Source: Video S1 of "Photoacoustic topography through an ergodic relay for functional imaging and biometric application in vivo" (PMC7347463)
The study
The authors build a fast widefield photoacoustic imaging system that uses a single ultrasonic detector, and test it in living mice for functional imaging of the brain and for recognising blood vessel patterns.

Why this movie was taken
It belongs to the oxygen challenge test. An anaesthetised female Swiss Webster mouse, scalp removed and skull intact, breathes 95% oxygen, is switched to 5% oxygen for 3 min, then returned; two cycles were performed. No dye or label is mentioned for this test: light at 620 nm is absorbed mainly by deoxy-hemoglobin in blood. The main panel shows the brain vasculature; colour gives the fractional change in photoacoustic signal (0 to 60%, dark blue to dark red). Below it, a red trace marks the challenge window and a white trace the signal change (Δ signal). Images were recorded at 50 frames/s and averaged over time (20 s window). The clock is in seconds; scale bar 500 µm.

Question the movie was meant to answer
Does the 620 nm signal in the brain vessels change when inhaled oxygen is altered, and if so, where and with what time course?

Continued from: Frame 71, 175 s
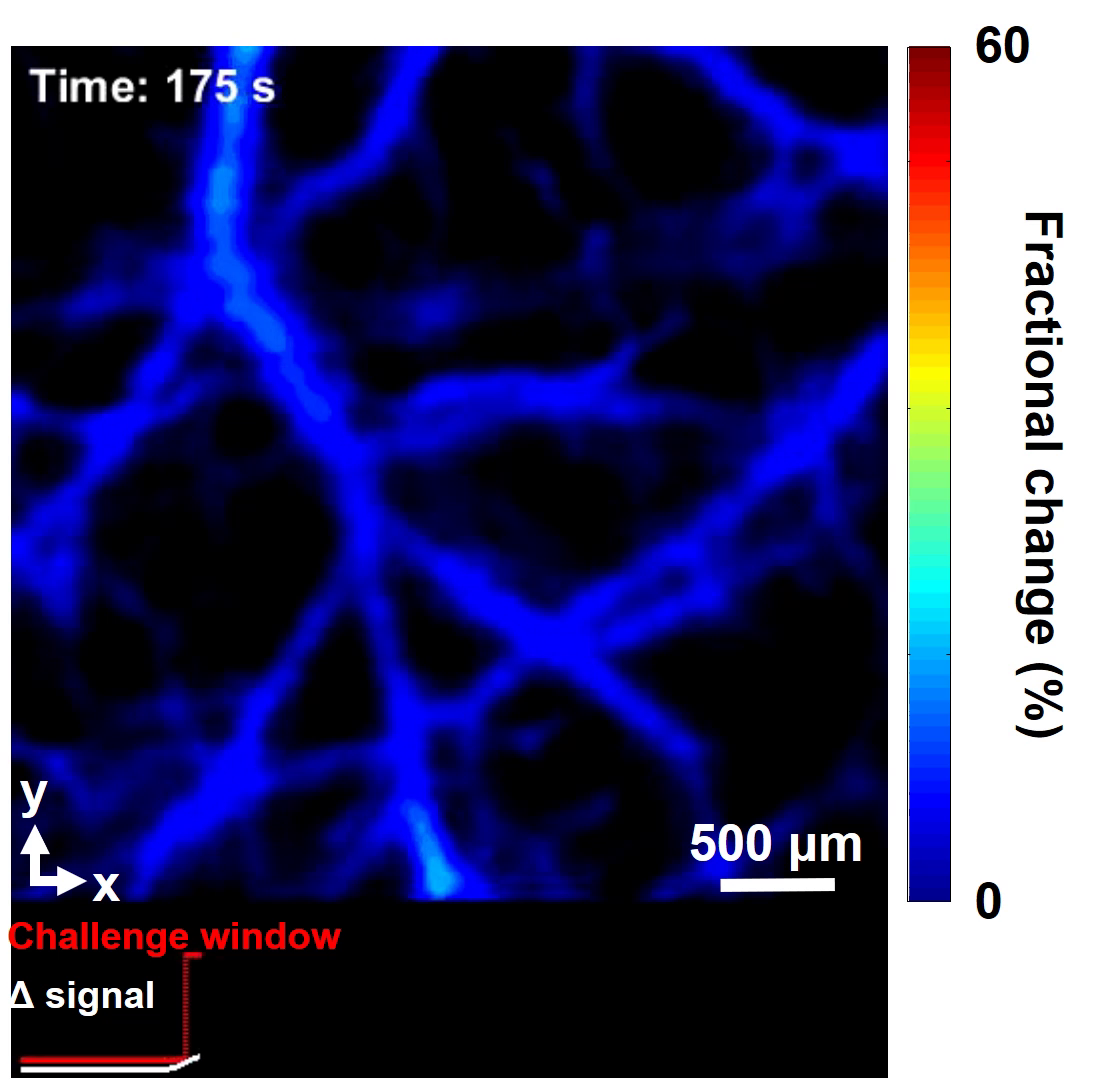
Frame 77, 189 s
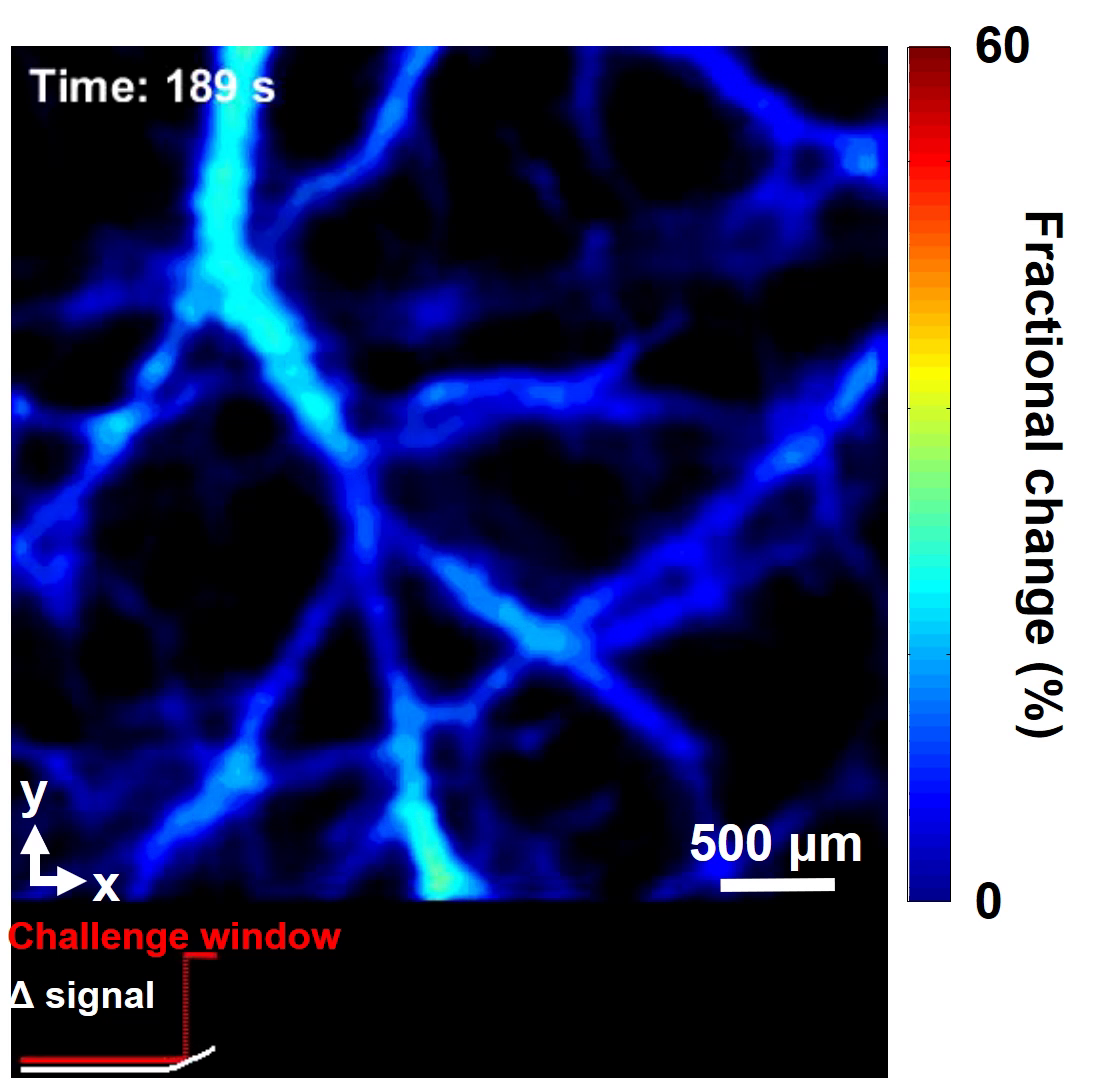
Low oxygen is now very probably desaturating blood across the cortical network. The broad trunk climbs from roughly 10-15% to 20-25% above baseline in 14 s, far faster than the pre-switch drift, while the challenge stays on and Δ signal keeps rising. If the 20 s window looks backward, it now holds only data from after the marker.

The rise begins at separate sites: the crossing of two large branches by 178 s, the left-hand branch by 182 s, then more side branches by 185-189 s. This patchwork supports a shared supply failure over a travelling front. With less oxygen loaded in the lungs, arterial blood should arrive desaturated, and neurons still consume oxygen, so venous blood ends lower still.

The trunk's narrow middle lags both its ends, though adjoining blood should be similarly saturated, so part of this pattern probably reflects vessel size and signal weighting. Hypoxic dilation may add blood, but the brightening core does not demonstrate widening.

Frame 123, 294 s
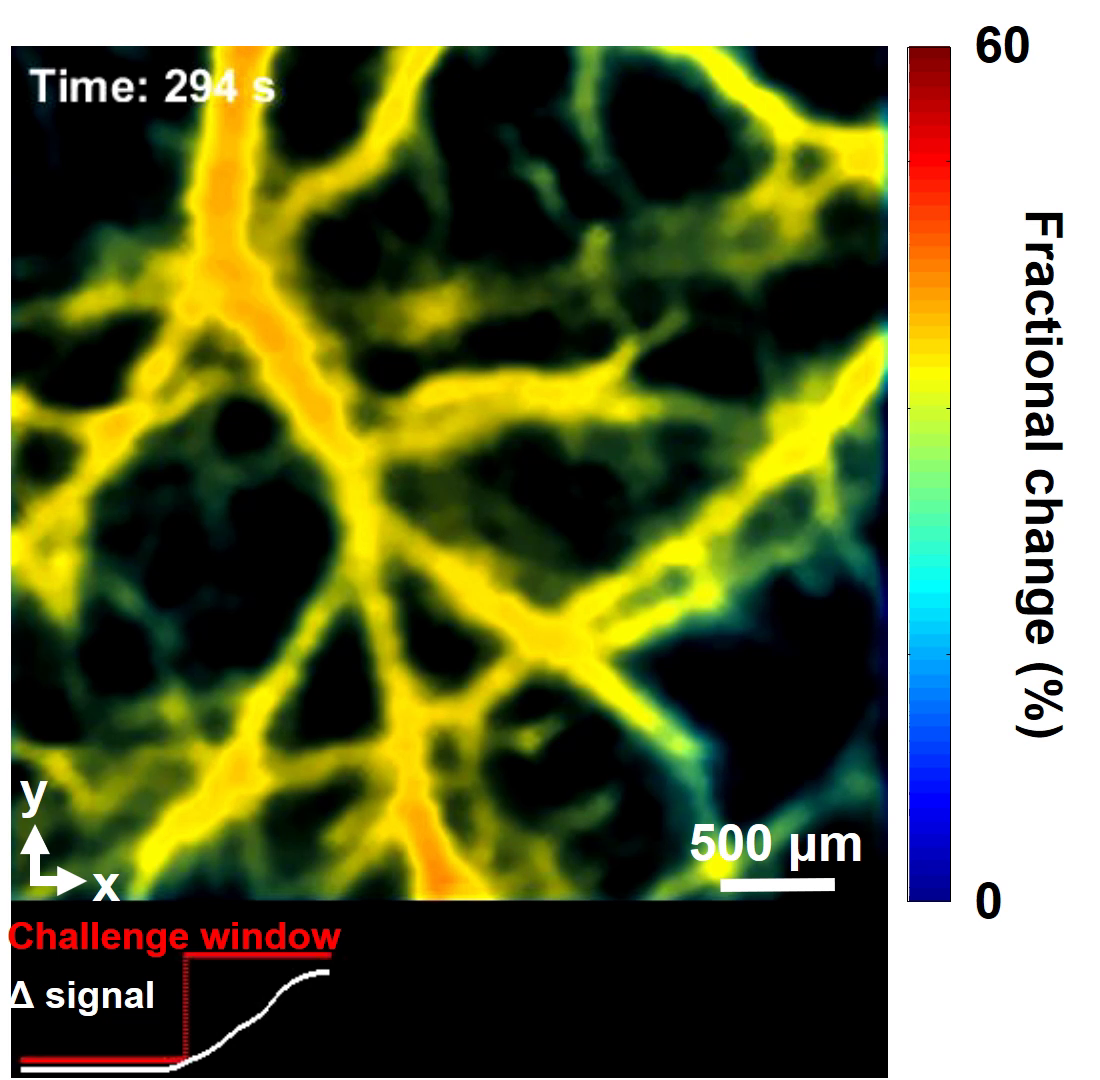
The cortical blood goes through its main desaturation, then approaches a new low-oxygen steady state while the challenge is still on. The broad trunk climbs from just over 20% to about 37% above baseline by 224 s, then slows to about 41-43% by 294 s. The branches start later but largely catch up, most reaching 37-40%. Δ signal keeps climbing until about 270 s, then levels off.

This S-shaped course fits oxygen-rich gas washing out, hemoglobin descending the steep part of its binding curve, and arterial supply then settling at a lower level. The plateau need not mean fully deoxygenated blood; increased cerebral flow may help hold it, though dilation is not demonstrated. A fall from roughly 60% to 40% saturation would give a similar gain, whereas nearly saturated arterial blood should change far more, so venous blood may dominate unless blurring or normalisation compresses the scale.

Correction: the trunk's narrow middle has nearly caught its ends, so fixed size weighting alone cannot explain its earlier lag.

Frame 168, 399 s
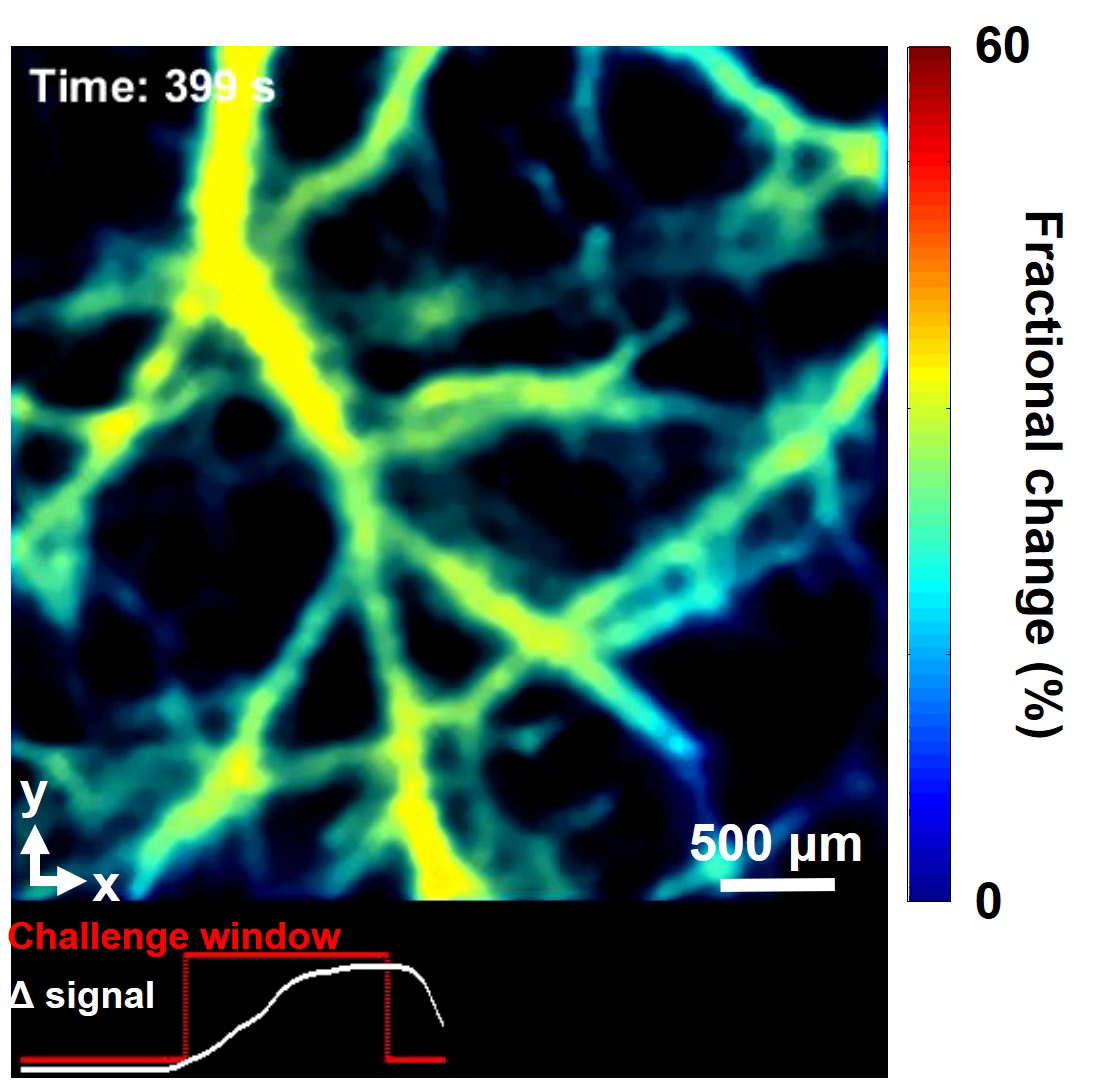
The cortical blood holds its low-oxygen plateau through about 330 s, then begins to reload oxygen around the end of the challenge at about 346 s. The vessel map starts to fade at roughly 341-346 s, at or just before the marker, while Δ signal first dips about 13 s after it and falls clearly by 20 s. A true response should follow the switch by lung refilling and circulation, so the map's earlier start probably reflects averaging or marker timing. This reversal still ties most of the large signal to inhaled oxygen rather than to slow drift.

By 399 s Δ signal has lost more than half its rise, in about 40 s, roughly twice as fast as it built up. Breathing 95% oxygen probably lifts alveolar oxygen well above what saturates hemoglobin, and any hypoxia-raised blood flow would help flush out deoxygenated blood.

The main branches fall from 37-40% to roughly 31-37% above baseline and some fine ones to 17-26%, while the broad trunk stays near 37%. The trunk rose first and now clears last, so transit order alone fits poorly. Venous blood clearing after arterial blood could explain the recovery lag, but signal weighting could contribute to both. The map falls proportionally less than Δ signal, so their scales probably differ.

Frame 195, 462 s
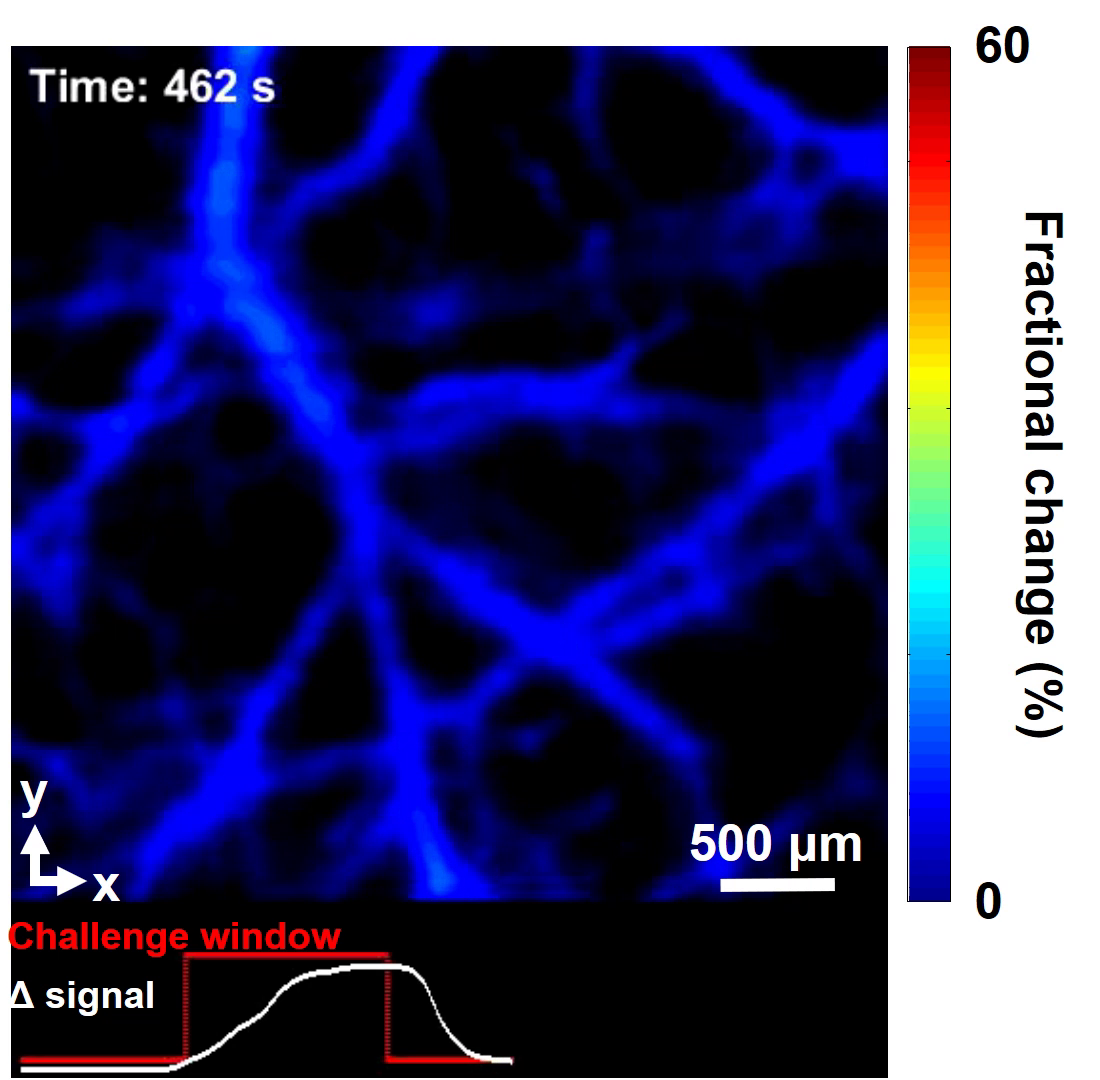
The cortical blood reloads most of its lost oxygen over this interval, then slows close to baseline. Main branches fall from 31-37% to about 7% above baseline and the broad trunk from about 37% to 10-12%, fastest at roughly 445-455 s and slowing by 462 s. As arterial saturation reaches the flat top of the binding curve, further oxygen removes little deoxy-hemoglobin, so the tail probably reflects venous blood clearing and tissue oxygen stores refilling. The trunk stays highest throughout, which fits a draining vein without proving it.

Recovery across the whole network argues against lasting damage to oxygen delivery. Δ signal slows to a gentle decline slightly above its start: a slow remainder, altered blood volume or the earlier drift could explain this.

Correction: a simple scale difference cannot reconcile map and trace. At 427 s Δ signal keeps only about a sixth of its rise while the vessels keep over half, yet at the same trace level on the way up, near 173 s, most of the trunk stood at about 9% and the branches at 7%. The map therefore also trails the trace here, so different averaging or sampled regions are likely.

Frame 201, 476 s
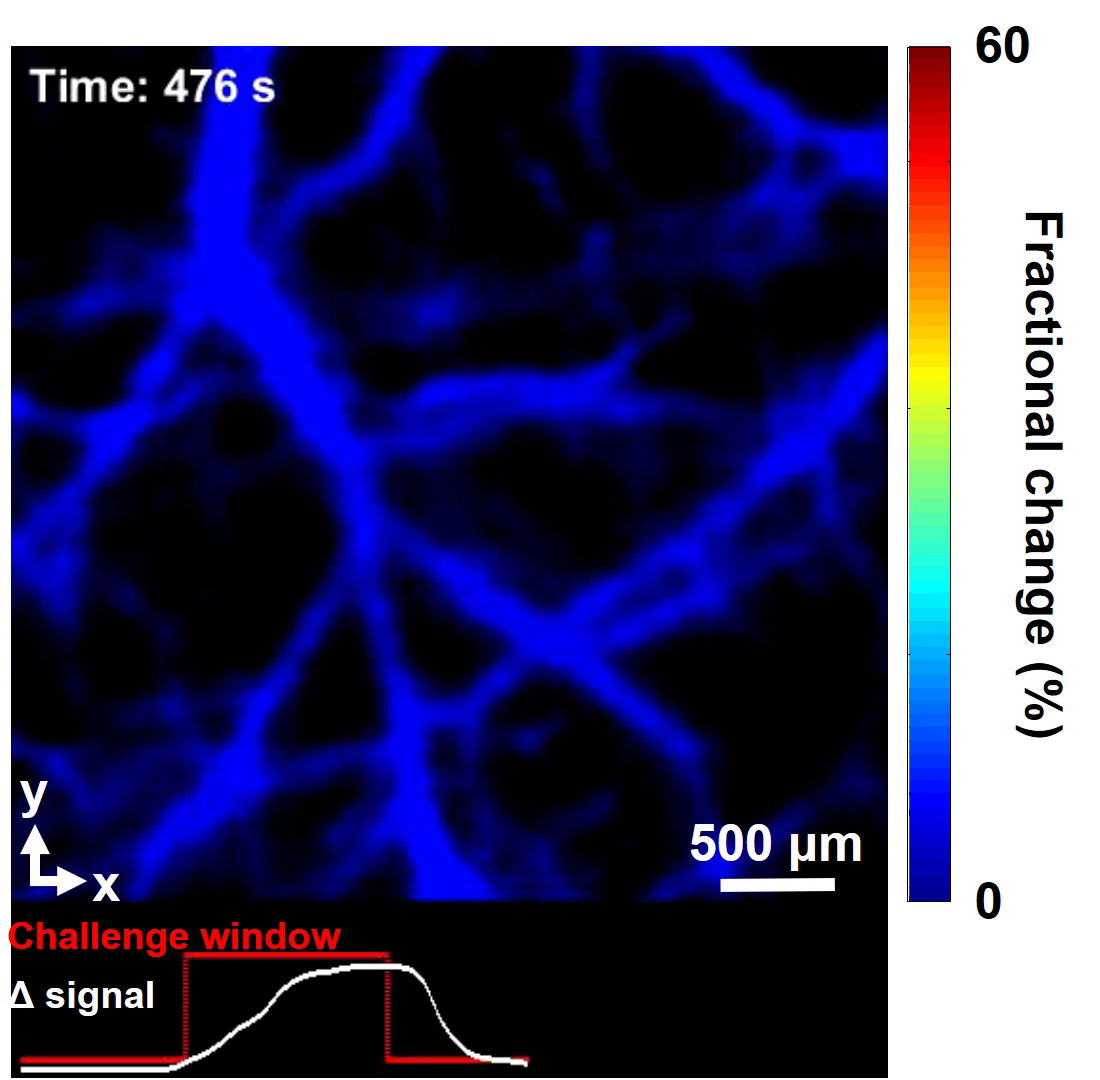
The cortical blood completes the late part of its reoxygenation, with the broad trunk losing its lead over the branches. The trunk falls from 10-12% to about 7% above baseline, its upper length and opposite end fading together by 472-476 s, while the branches lose perhaps one percent. If the trunk is a draining vein, its last excess deoxy-hemoglobin is now clearing as better-oxygenated blood leaves the capillaries. A decline in any hypoxia-raised blood volume could look the same.

The switch back was about 130 s ago, much longer than a mouse's circulation time or the averaging window, so transit alone cannot explain this tail. Slow restoration of tissue oxygen or of cerebral flow is plausible.

The vessels are now near their level at the marked switch, about 7%, not the original near-zero baseline, so the earlier drift may persist underneath. Δ signal is still edging down, which favours a slow remainder over a fixed offset for at least part of its own residual.

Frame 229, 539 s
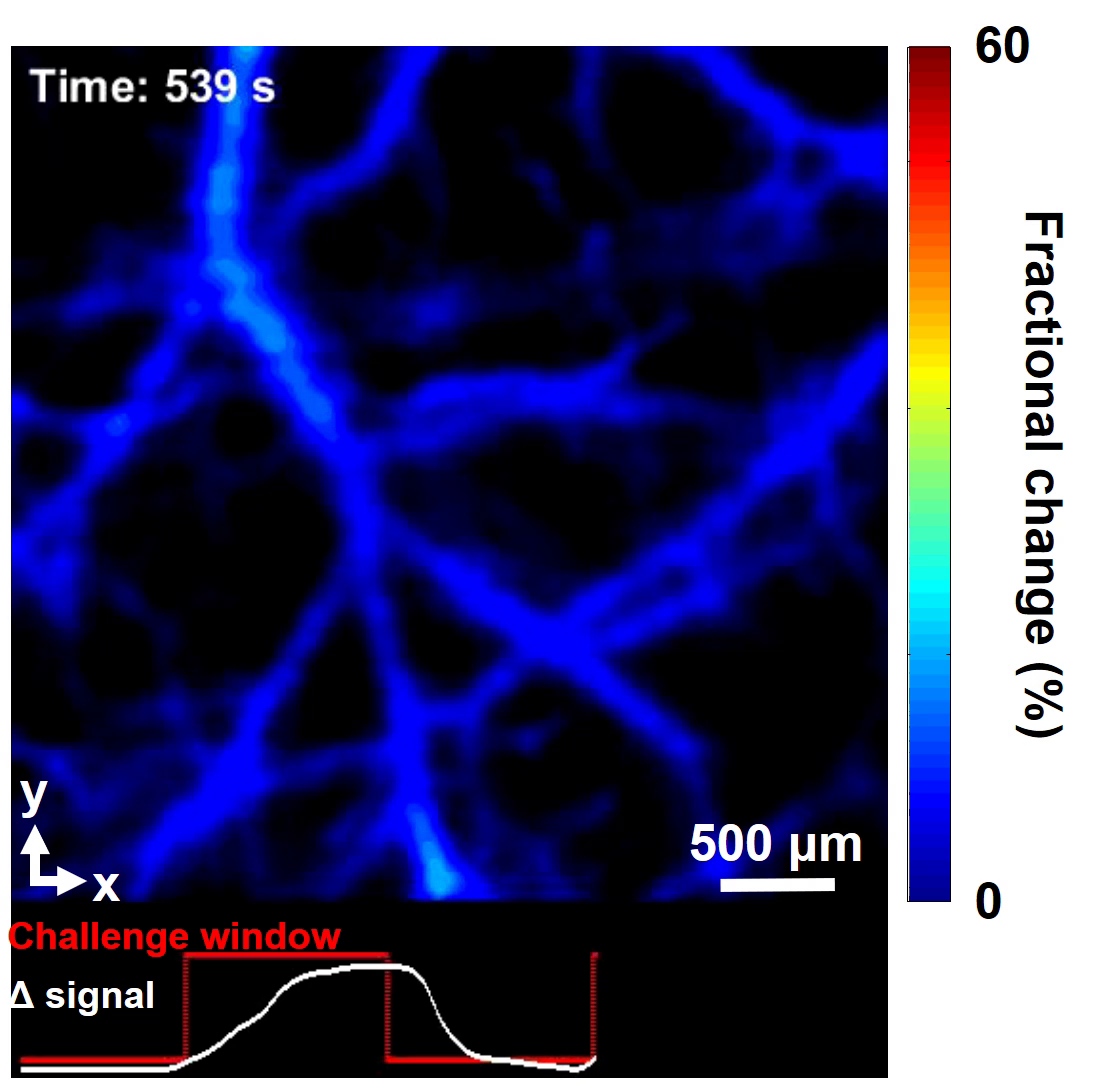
The cortical blood reaches the end of its first recovery, then turns toward a second desaturation. From 476 to about 490 s the vessels fade by less than a percent, then stall with branches near 5-6% and the broad trunk near 7%, several percent above their level before the first challenge. Δ signal alone reaches its original baseline, at about 515-520 s. The trace suggests full return and the map an incomplete one: remaining deoxy-hemoglobin, altered blood volume, or exaggeration of small residuals by the map's scale could explain the gap.

The vessels begin to rise again from about 504-510 s. The broad trunk then leads again: a small patch appears at its edge end by 518 s, its upper core lifts by 528 s, and both stretches reach roughly 12-17% by 539 s, while most branches gain little. Repetition makes noise unlikely and fits a vein with partly unloaded hemoglobin, though stronger signal weighting in this vessel would repeat too.

The challenge trace steps up only between 528 and 539 s, after the rise began. The map led its marker by about 50 s at the first challenge, by a few seconds at the switch back and by about 30 s now, so no single timing offset fits; forward averaging and imprecise marking may both contribute.

Correction: because the early rise recurs, spontaneous drift is a weaker explanation for the first one.

